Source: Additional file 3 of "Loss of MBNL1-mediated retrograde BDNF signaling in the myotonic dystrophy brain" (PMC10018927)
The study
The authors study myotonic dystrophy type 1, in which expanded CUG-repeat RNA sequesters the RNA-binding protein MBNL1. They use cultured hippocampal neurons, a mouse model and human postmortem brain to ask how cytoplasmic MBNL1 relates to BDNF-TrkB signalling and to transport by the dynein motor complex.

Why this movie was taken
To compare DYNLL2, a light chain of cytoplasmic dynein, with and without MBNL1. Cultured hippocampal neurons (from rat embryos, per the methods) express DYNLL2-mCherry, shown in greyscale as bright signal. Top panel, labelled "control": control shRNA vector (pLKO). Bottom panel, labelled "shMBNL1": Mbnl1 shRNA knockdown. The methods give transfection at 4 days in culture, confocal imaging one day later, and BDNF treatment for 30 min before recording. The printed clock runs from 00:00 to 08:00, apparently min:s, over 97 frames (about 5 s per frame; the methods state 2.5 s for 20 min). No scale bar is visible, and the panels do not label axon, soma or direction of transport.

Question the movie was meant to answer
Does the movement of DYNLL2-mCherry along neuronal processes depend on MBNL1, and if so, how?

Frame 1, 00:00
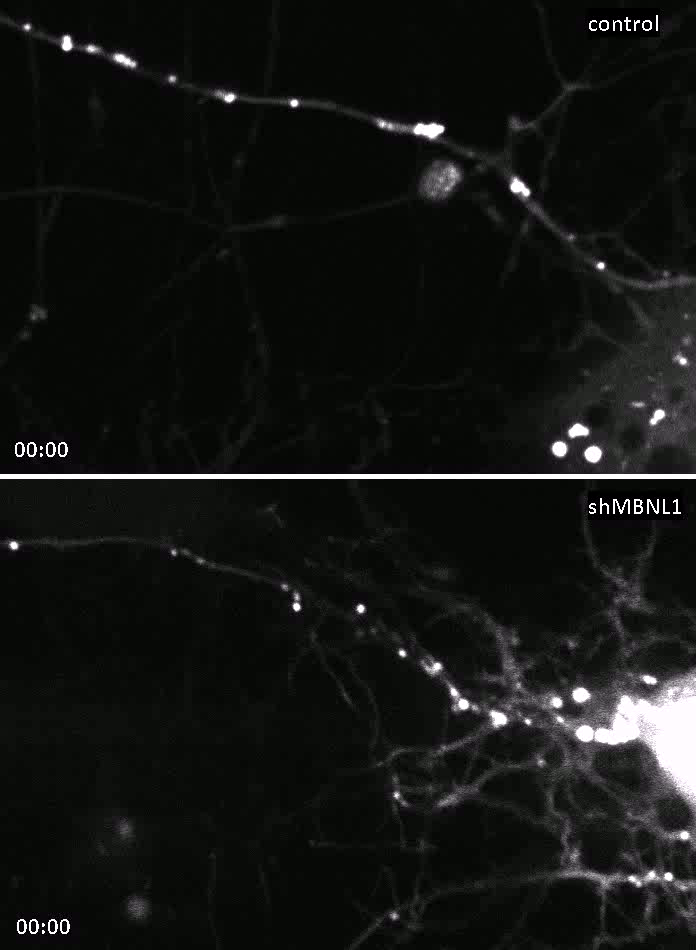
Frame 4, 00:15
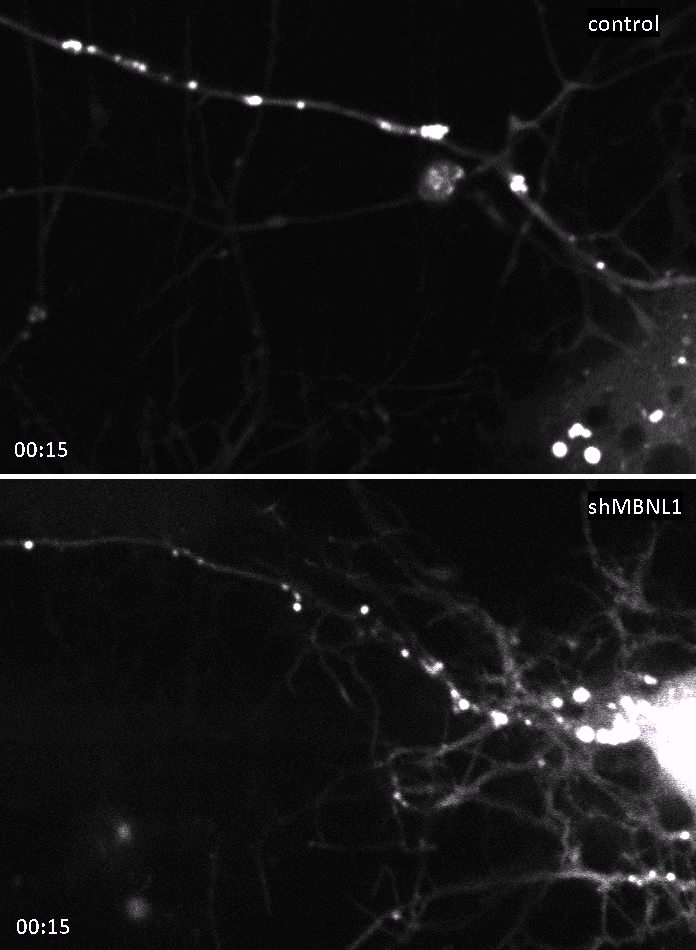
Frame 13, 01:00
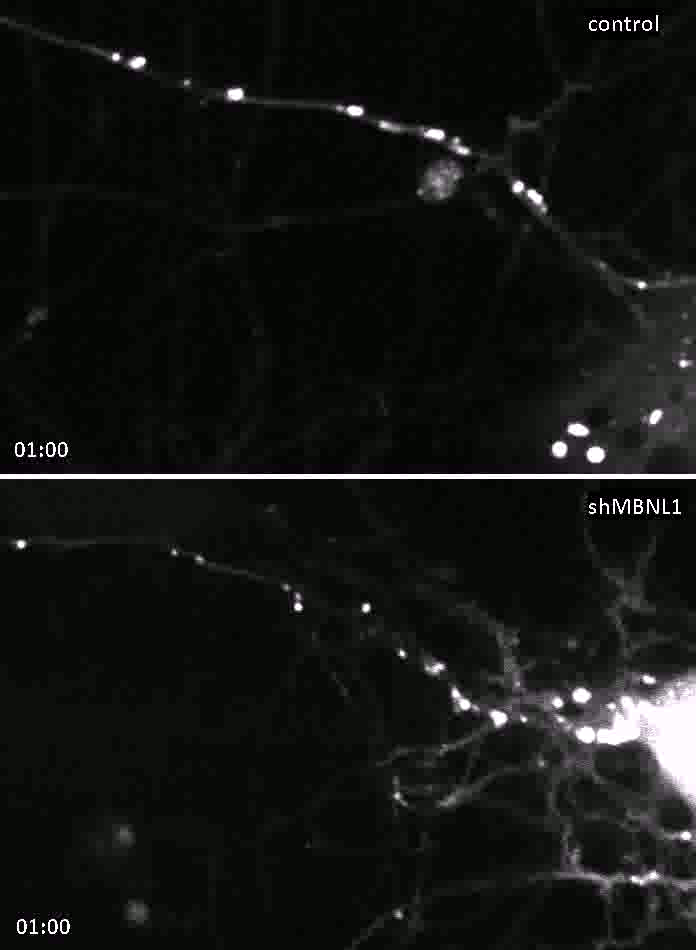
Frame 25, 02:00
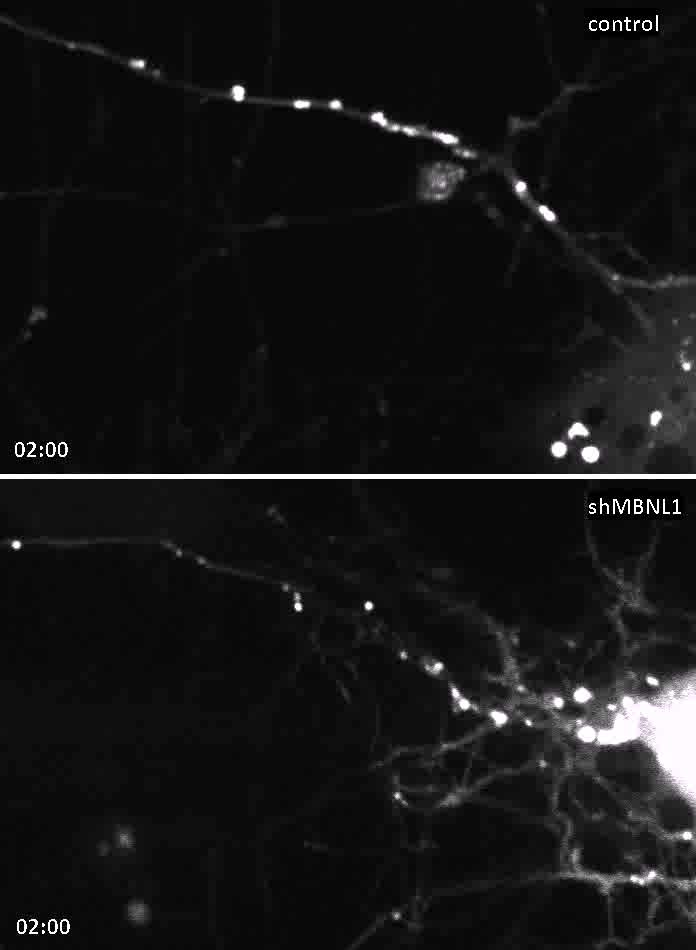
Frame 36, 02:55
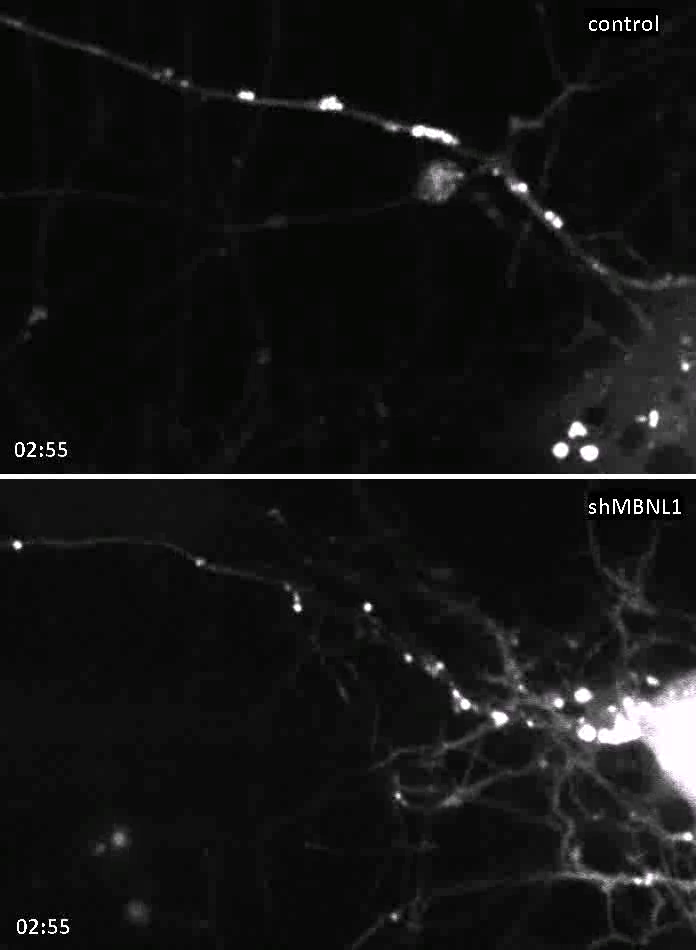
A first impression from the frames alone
The knockdown punctum shuttles between two recurring limits, as if moving between two docking sites or on a finite tether. Seen: the punctum moves somaward and back several times, and its excursions repeatedly end at about the same inner and outer positions. It parks at the inner limit from about 03:20 to 05:40, then returns and ends near the outer one. Inference: weak dynein alone should give runs of variable length. Shared end points suggest anchors, a tether or a short usable microtubule segment, with motors still able to move cargo inside that range. The knockdown phenotype could then be failure to leave a confined stretch rather than failure to move. The outer limit lies close to the edge of view, and only one punctum shows this.

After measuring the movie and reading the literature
Bounded back-and-forth movement of one dynein-labelled spot
One glowing spot in a neuron lacking MBNL1 really does move back and forth within a short stretch, but evidence that it turns at fixed points is weak, similar bounded movement is seen where MBNL1 is present, and the paper already counts back-and-forth movement at about equal rates with and without the knockdown.

What decides the mechanism was not imaged: there is no microtubule, actin or motor label, and only one knockdown neuron with one such spot. The tests that could be run do not establish two fixed limits.

The movement itself is real. Over eight minutes the most distal spot covers 28 pixels and ends about 2 from its start, while landmarks drift less than 4. It rests at its somaward extreme from about 03:15 to 05:45.

Does it keep returning to the same limits? Partly. Five of 6 inward runs turn within 3.6 pixels of one another, and 4 of 5 outward runs within 3.7. Yet the long rest lies 8 pixels or so beyond the common inner turn and was reached once. Under simulated random walks or a single soft well, such clustering gives p from 0.036 to 0.31, with 2 of 12 variants below 0.05; a second measure gives 0.024 to 0.17. That is a hint from one track whose outer end is near the picture edge, where a spot that left would have been lost.

The link to MBNL1 fares worse. By one linking rule, 3 of 6 long control tracks wander within bounds and reverse repeatedly. In the knockdown neurite this spot is the only one of 12, and the rule caught it only after I restored frames the linker had lost; 9 of 12 range 10 pixels or less. The control axon is crowded and its fast spots escape the rule, so these numbers show presence, not a rate. Where MBNL1 is overexpressed, spots shuttle across about 50 pixels and stop repeatedly at one place, though several spots are involved.

The paper already holds this class of motion. It describes MBNL1 moving 'bidirectionally within a certain range', and Figure 3d counts bidirectional DYNLL2 events, 34 of 318 in control and 20 of 253 in knockdown, plotted as 10 and 11 per cent; the starred change is in retrograde movement. It does not analyse turning points.

Runs, pauses and reversals arise when dynein and a kinesin share a vesicle (PMC10662051). Recurring pauses have been assigned to microtubule ends in worm axons (PMC7873188). Either could produce this track.

My conclusion, for this one spot: most likely ordinary bidirectional cargo, possibly with a local track constraint, with no sign that MBNL1 loss causes it. Many spots away from the image edge, in both conditions with tubulin labelled, would test it.

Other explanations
(1) Short usable microtubule segment or local obstacles. For: 5 of 6 inner and 4 of 5 outer turns cluster within 4 px; microtubule ends are known pause and occasional reversal sites (PMC7873188). Against: p 0.036-0.31, one run passes the common inner turn by 8 px; no tubulin label. About 12%, and nothing in it requires MBNL1.
(2) Two docking sites. For: two main histogram peaks. Against: the inner dwell site was used once in 6 inner turns. About 5%.
(3) Elastic tether. For: range fits a soft single well. Against: a 2.5 min rest at the far inner end is not what a restoring force would give. About 4%.
(4) Drift, neurite bending or compression. Against: landmarks drift under 4 px while it moves 28; sharply resolved at each position. About 3%; saturation and compression still limit sub-pixel claims.
(5) Knockdown-specific confinement (compatible with 1-3, so scored separately, about 4%). Against: control 3 of 6 bounded; Fig. 3d 10 vs 11%. In the knockdown neurite 9 of 12 tracks range 10 px or less: stillness dominates there.

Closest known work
PMC10018927 (source; opened, passages), nearest: same reporter, same movement class counted in both conditions; differs only in not analysing turning points. Left as new: a weak hint, in one track, that turns cluster.
PMC7873188 (opened, passages): synaptic vesicle precursors in C. elegans axons pause at recurring positions taken as microtubule ends; reversals rare, slightly commoner there. Different cargo, no repeated shuttling.
PMC10662051 (opened, passages): vesicles with purified dynein-dynactin-BICD2 and kinesin-3 show runs, pauses and reversals without regulators. Same motion type, in vitro.
PMC10035078 and PMC6884526 (search abstracts only, leads): dynein and bidirectional late endosomes in dendrites; TrkB amphisomes signalling at boutons.

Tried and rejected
Drift as cause. MSD plateau as proof of a tether (one dwell dominates). Two-site docking (dwell site used once). My earlier statement that turning points spread freely was too strong: 5 of 6 inner turns cluster. A check tracks that jumped to x near 0 or to a neighbour, t172 in a check, and the windowed control tracks of a check (window bounds the range) are not used for counts; a check replaces them with one unwindowed rule. That rule misses the target punctum because the link breaks at frame 87, so its 0 of 12 is corrected to 1 of 12. The MBNL1-movie shuttle cannot be assigned to one particle.

